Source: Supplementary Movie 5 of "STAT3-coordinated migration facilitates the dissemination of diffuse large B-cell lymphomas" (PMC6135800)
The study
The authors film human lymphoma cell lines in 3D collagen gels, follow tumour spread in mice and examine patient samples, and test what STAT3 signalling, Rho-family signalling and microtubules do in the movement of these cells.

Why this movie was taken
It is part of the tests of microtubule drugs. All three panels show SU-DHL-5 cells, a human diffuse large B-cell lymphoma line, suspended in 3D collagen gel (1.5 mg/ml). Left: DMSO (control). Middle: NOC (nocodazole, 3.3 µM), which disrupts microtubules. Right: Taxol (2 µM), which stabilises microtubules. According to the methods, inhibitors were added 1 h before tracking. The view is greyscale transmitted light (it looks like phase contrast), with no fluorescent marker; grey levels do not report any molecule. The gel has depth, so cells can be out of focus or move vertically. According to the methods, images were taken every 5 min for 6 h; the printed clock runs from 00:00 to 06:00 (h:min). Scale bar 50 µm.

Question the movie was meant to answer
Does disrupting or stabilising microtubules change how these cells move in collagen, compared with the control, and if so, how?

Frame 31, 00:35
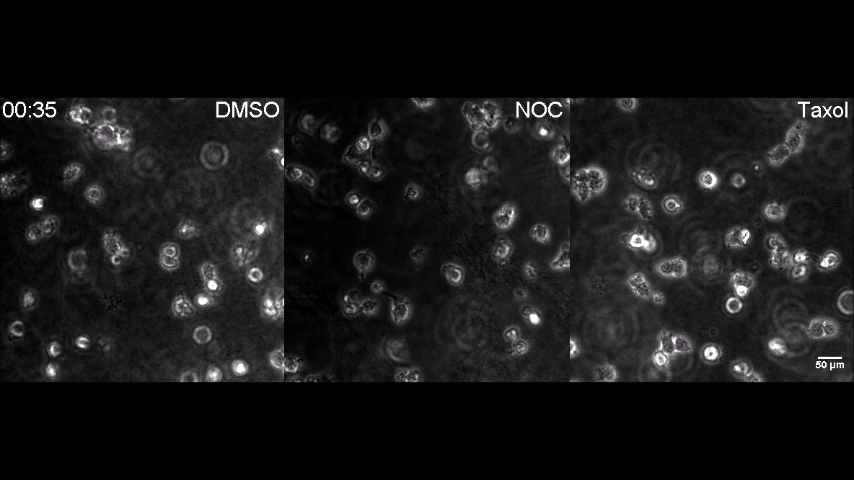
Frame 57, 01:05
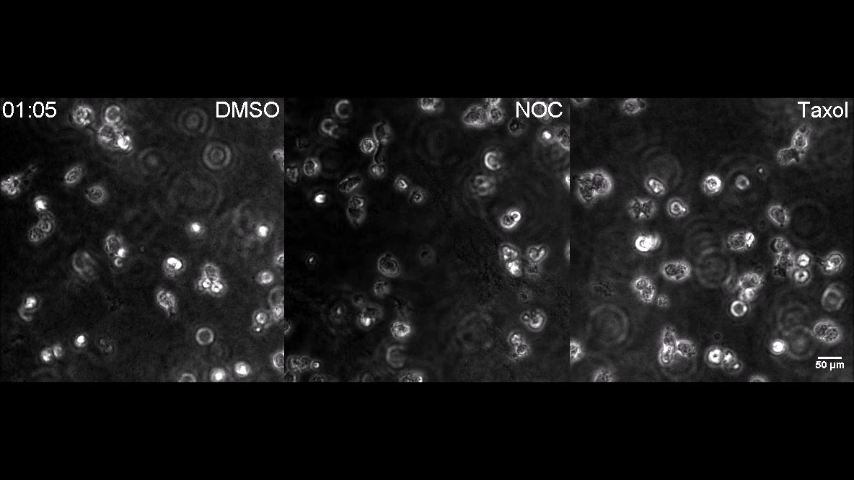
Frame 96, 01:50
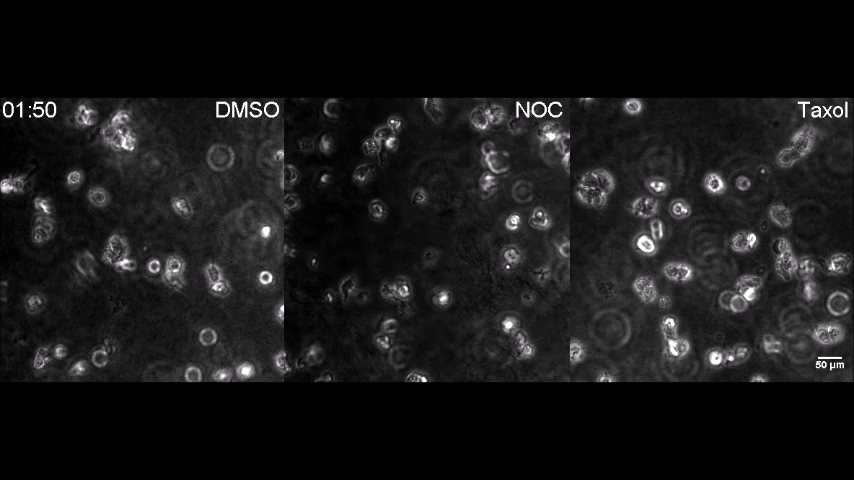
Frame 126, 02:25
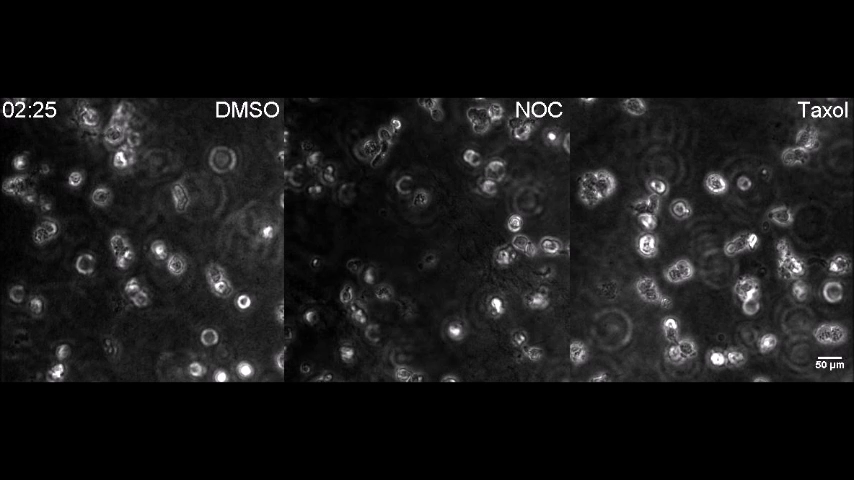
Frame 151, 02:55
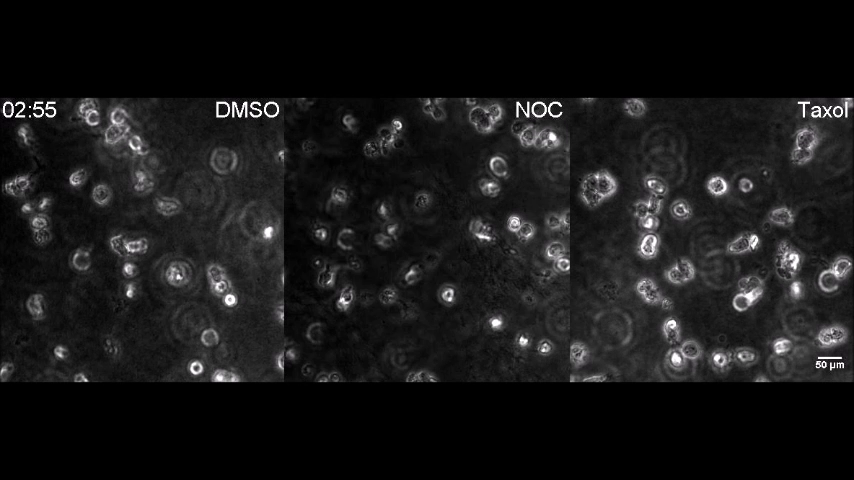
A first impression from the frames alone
Pieces left by nocodazole cells persist, fixed in the gel, for hours. Frames: two dark pieces appear where cells were drawn out and then departed (00:15-00:35). Both keep their positions relative to each other and to the third body for hours, though the branched one becomes hard to identify late. They neither swell nor round up, and neighbours do not clear them. Knowledge: migrating cells can leave tail fragments and migrasome-like membrane on matrix, and dendritic cells in nocodazole can fragment in collagen. Inference: these may be stable, matrix-anchored cytoplasmic or membrane pieces shed by lymphoma cells, and possibly a contact-dependent signal source. Caution: a dark granular patch also sits in the DMSO gel from the start, and the third body predates the movie, so drug specificity is unproven.

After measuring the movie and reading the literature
A lymphoma cell's leftover piece keeps changing shape
In one collagen gel with the microtubule-breaking drug nocodazole, one lymphoma cell seems to pull away from a small branched piece that stays put but keeps changing shape for nearly four hours, more like a live cell fragment than inert debris, although this was seen once and without any marker.

What is missing comes first. No marker, no second nocodazole movie and no working count per cell exist here, so neither the nature of the pieces nor a drug effect is tested. What follows rests on one gel and, for shedding, on one traceable event.

The first reader saw two dark bodies left by departing cells, and a third already present, all fixed for hours. After correcting gel drift (about 27 px sideways) all three bodies are real and hold position to within a few pixels, but they differ in kind.

The third body is there from the first frames and hardly changes: probably debris. The knob appears at 0:30-0:35 when a cell moves off; the cell covered the site at every earlier time, so a pre-existing object cannot be excluded.

The branched body is the interesting one. Its site is clear gel at 0:00-0:05. A cell stretches across, its tail ends there at 0:15, and by 0:25 the cell has gone and a dark fork remains. It is not inert as the reader thought: X, Y, V and bar shapes follow each other at 5-min intervals. Patch correlation at 5 min is 0.60 against 0.79 for the third body; at about 1 h 0.32 against 0.71, and the third body scores 0.77 at the branch's own times. Against this, one empty-gel patch also scores 0.60; its contrast is about a third of the branch's, so noise alone should not lower the branch so far, but halos and focus remain partial rivals. The fork is recognisable to about 4:10. Cells then cover it and a compact bright body is there at the end, so persistence to 6:00 and "does not round up" are not shown.

My reading, about 0.5 and inferred: a part that failed to retract tore off as a live, gel-held cytoplasmic fragment. A small separate cell or debris released by the passing cell is the main rival. A signalling or migrasome role has no evidence here.

By eye no new lasting piece appears in DMSO, Taxol or three other SU-DHL-5 fields, but automated counting failed and control cells move less. Drug specificity is unproven.

The source paper plots speed, displacement and RhoA, not pieces. Kopf et al. 2020 reported that nocodazole-treated dendritic cells in collagen fragment into motile pieces. This is a probable lymphoma instance; only the stay-in-place, shape-changing behaviour is new, in one event.

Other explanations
(1) Small separate cell, apoptotic cell or debris carried in and released by the moving cell. For: dark irregular body beside the cell group at 0:00, ragged outline. Against: the tail is continuous with the cell at 0:15. About 0.25.
(2) Inert debris or clumped collagen moved by neighbours, or its look changed by focus and halos. For: neighbours touch the site; the third body and DMSO patch show that such static bodies exist; one empty-gel patch scores as low at 5 min. Against: different arm patterns at cell-free times while the third body, about 30 px away, keeps its look. About 0.2. For the knob, a pre-existing body under the cell is the leading rival, about 0.5.
(3) Stable migrasome or retraction-fibre residue, as the first reader suggested. Against: arms re-form; no thin fibre or vesicle is resolved; migrasomes are described as vesicles on thin retraction fibres (abstracts). About 0.05.
(4) Compression or spliced frames. Against: present over dozens of separate time points. Below 0.02.

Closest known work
Nearest: PMC7265309 (Kopf et al. 2020, J Cell Biol), opened, a check. Nocodazole-treated dendritic cells in collagen frequently lost coherence and fragmented; cells ruptured into motile pieces; Lfc-deficient cells auto-fragment into migratory cytoplasts. Same: drug, 3D collagen, amoeboid cells, active pieces. Left as new: a B-lymphoma line, and a piece that stays in one place while changing shape (one event).
PMC2808253 (Takesono et al. 2010), opened, a check: nocodazole makes T cells bleb, destabilises the uropod, raises RhoA; long tails after ROCK inhibitor mostly retract. No lasting shed pieces in the passages read.
PMC9763939 (B-cell leukaemia and lymphoma lines under agarose), opened, a check: ROCK inhibition gives adherent elongated cells; no nocodazole or shed pieces in the passages read.
Abstracts only: PMC4552846 (anucleate Dictyostelium and leukocyte fragments bleb); PMC10723291 (C. elegans leader cell fragments); PMC7842913 (BepC causes rear-retraction failure and fragmentation); PMC11473597 and PMC9786993 (migrasome reviews).

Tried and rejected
Two automated detectors of new persistent small bodies: the first missed the knob; the retuned one found the knob and third body but missed the visible DMSO patch and gave 57 tracks in the dark shScr panel. Counts rejected, no rate by drug claimed. A version in a check returned no output; the first loading script failed. Short-lag correlation alone as proof of reshaping: rejected, because an empty-gel patch gives the same 0.60. Centroid tracks are noisy (2-3 px), so only "held to within a few px" is stated. A lower remnant at x408,y305 looks static (0.79 and 0.67); its origin was not resolved.

